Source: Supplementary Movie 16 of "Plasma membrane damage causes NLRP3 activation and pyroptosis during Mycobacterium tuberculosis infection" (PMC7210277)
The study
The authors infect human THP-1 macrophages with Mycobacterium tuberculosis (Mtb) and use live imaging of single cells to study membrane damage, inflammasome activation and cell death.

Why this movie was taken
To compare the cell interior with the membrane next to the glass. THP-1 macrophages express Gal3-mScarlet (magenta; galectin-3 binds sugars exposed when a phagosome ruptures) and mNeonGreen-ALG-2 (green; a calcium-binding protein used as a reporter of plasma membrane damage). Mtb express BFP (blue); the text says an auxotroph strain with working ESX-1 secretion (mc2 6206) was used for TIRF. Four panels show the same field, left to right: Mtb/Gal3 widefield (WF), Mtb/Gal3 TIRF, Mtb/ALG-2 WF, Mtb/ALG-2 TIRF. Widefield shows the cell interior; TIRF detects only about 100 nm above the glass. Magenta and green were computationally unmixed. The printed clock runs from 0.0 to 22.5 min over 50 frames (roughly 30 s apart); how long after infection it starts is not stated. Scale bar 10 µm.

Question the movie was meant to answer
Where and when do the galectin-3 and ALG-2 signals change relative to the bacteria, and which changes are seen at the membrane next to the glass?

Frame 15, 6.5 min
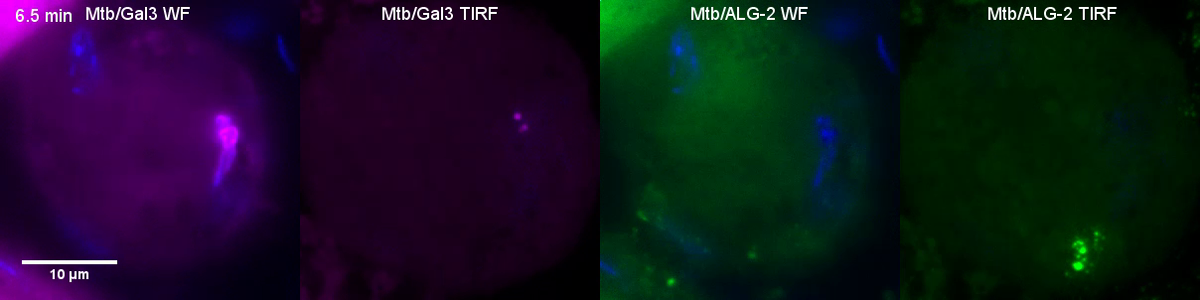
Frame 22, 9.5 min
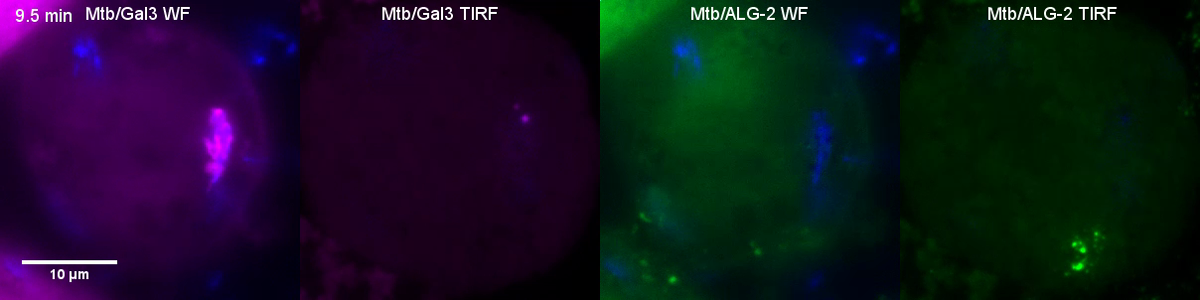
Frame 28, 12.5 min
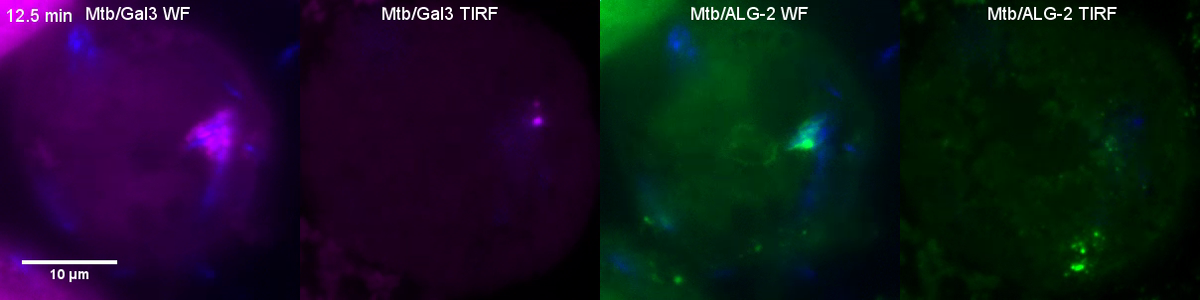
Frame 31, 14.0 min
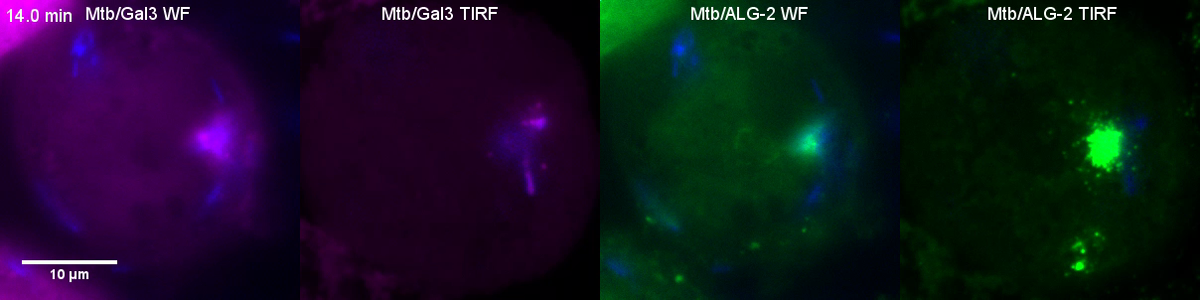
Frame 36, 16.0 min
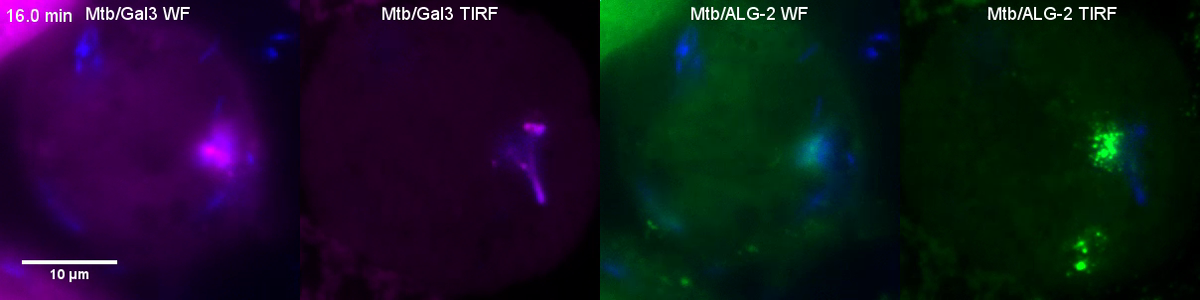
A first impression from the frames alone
ALG-2 appears inside the cell about 2.5 min before a dense patch forms at the glass in the same lateral position. Seen: an ALG-2 spot appears in widefield at 10.5 min and is bright by 11.5-12.5 min, while TIRF there is nearly empty. From 13.0 min TIRF fills with puncta at about the same lateral position, and by 14.0 min it is a dense patch. The galectin-3-coated bundle pushes a lobe toward the cell centre in the same place at 11.5-12.5 min. Inference: the first calcium source may lie above the glass (leaking compartment, its contact with an internal vacuole, or an upper or infolded plasma membrane), with ventral ALG-2 following as the structure descends or calcium reaches the ventral membrane. A simple view of two independent damaged membranes does not explain the shared position and the interior-first order.

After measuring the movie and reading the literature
Damage reporter lights up inside before at glass
In one infected macrophage, a calcium-dependent membrane-damage reporter gathered on ruptured, bacteria-filled material inside the cell about 2 to 2.5 minutes before a dense patch formed on the cell surface beneath it; which membrane was marked first is untested.

What cannot be told comes first: nothing in this movie identifies the membrane that ALG-2 marks first. Widefield gives no height, and there is no membrane label or calcium dye. The interior-first order is one event: 1 of 2 Mtb episodes in one cell, and 0 of 1 silica episode.

ALG-2 binds membranes where calcium is high, and the authors use it as a plasma membrane damage reporter. Here a bundle of Mtb is coated by galectin-3 from about 5 min. No ALG-2 joins it until about 10 min. Widefield ALG-2 then passes z 10 at frame 24 (10.5 min), while TIRF passes that level at frames 28-31 for all 81 ROI positions tried within 2.1 um. At frame 28 widefield is at 61% of its first maximum and TIRF at 3%. The order is therefore real in this event. A fainter TIRF rise at frames 26-28 exists in a minority of positions, so TIRF is not silent.

In the second episode both views step at frame 43, which argues against a fixed sensitivity bias but also shows that the order is not general. Early widefield ALG-2 is structured and late ALG-2 blurred, without focus drift. The dense ventral patch comes as bacteria and galectin-3 rods enter TIRF range, which agrees with the authors' contact model.

At 11.0 min ventral ALG-2 puncta rise from 4 to 40 across the cell, while galectin-3 TIRF shows 2. This suggests that calcium reached the ventral side before the dense patch. It is inference: distant puncta did not separate cleanly from baseline in the calcium movie.

Two sources for the first signal are equally likely (about 40% each). Non-ventral plasma membrane is favoured by the cell-wide response and by the paper's calcium influx at ALG-2 but not galectin-3 events. Internal membrane is favoured by overlap: 100% of the first bright ALG-2 pixels lie in the galectin-3 mask, and in Movie 15 one of two galectin-3 compartments gains ALG-2. Rupture alone is not enough, since galectin-3 came five minutes earlier. Lysosome photodamage gave no bright ALG-2 patch, but small puncta there could not be assessed.

The paper reports the sequence, not this lag. Its sentence places ALG-2 at arrival in TIRF range, and Fig. 6c skips from +5 to +14 min and marks the second episode (frame matching inferred). The nearest paper is the source itself; ALG-2 on lysosomes and on invaded plasma membrane is known. What remains new is one timed interval.

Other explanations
1. First ALG-2 on internal membrane: ruptured phagosome, lysosomes or vacuole (about 40%). For: overlap 100% with the Gal3 mask at f25, ring beside it, Movie 15, ALG-2 known on calcium-releasing lysosomes (PMC10907313). Against: Gal3 from f12 with no ALG-2 until f23-24, so rupture alone is not enough; no calcium rise at Gal3 events; no bright ALG-2 patch in lysosome photodamage. WF overlap is projection, so it cannot prove this.
2. Ventral membrane damaged first but lifted out of TIRF (about 12%). Against: Gal3 TIRF at the site is flat before the patch (32.3, 32.8, 32.9, 33.7). For: the faint TIRF rise at f26-28, and unmixing weakens the Gal3 test.
3. Artefact of sensitivity, scaling, unmixing, codec or registration (about 5%). Against: 81-position grid, synchronous second episode, Gal3-only period without green.
4. Two unrelated events sharing a position (about 3%): cannot be excluded from one event.

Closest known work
Nearest opened: PMC7210277 (source). Same: Gal3 then ALG-2 near Mtb, and ventral ALG-2 when bacteria enter TIRF range. Left as new: one measured interval of 2-2.5 min in which WF ALG-2 sits on Gal3-coated material before the dense ventral patch.
PMC10907313 (opened, passages): calcium drives ALG-2 to lysosomes and ER exit sites; a known basis for interior ALG-2 and distant puncta, no infection or TIRF order.
PMC8755444 (opened, passages): ALG-2/ESCRT after plasma membrane permeabilisation in Candida invasion, repeated calcium transients; different pathogen and cell.
PMC6282207 (opened, passages): ESCRT response to Mtb phagosome damage; no ALG-2 text returned, no timing against PM.
PMC6329560, PMC7710011: search openings only, not opened. Six title/abstract searches, so absence in print is not established.

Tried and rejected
Against my reading or uninformative: second Mtb episode and silica are synchronous, so the order is not general; the first ALG-2 lies wholly in the Gal3 mask, favouring an internal membrane; faint TIRF signal at z>5 is present at f26-28 in 33 of 81 shifted ROIs; Movie 17 far puncta 13-29 before and 15-35 after, so distant puncta are not validated as a calcium readout; Movie 25 puncta counts are noisy from frame 1 (ALG-2 55-116, Gal3 10-60 in one cell), so absence of small lysosomal ALG-2 puncta cannot be claimed; texture registration failed, correlation below 0.17.
Rejected: focus drift; repeated frames; misregistration up to 2.1 um; codec alone for the f25 puncta. Lift-off made less likely, not excluded. Slow calcium spread disfavoured.

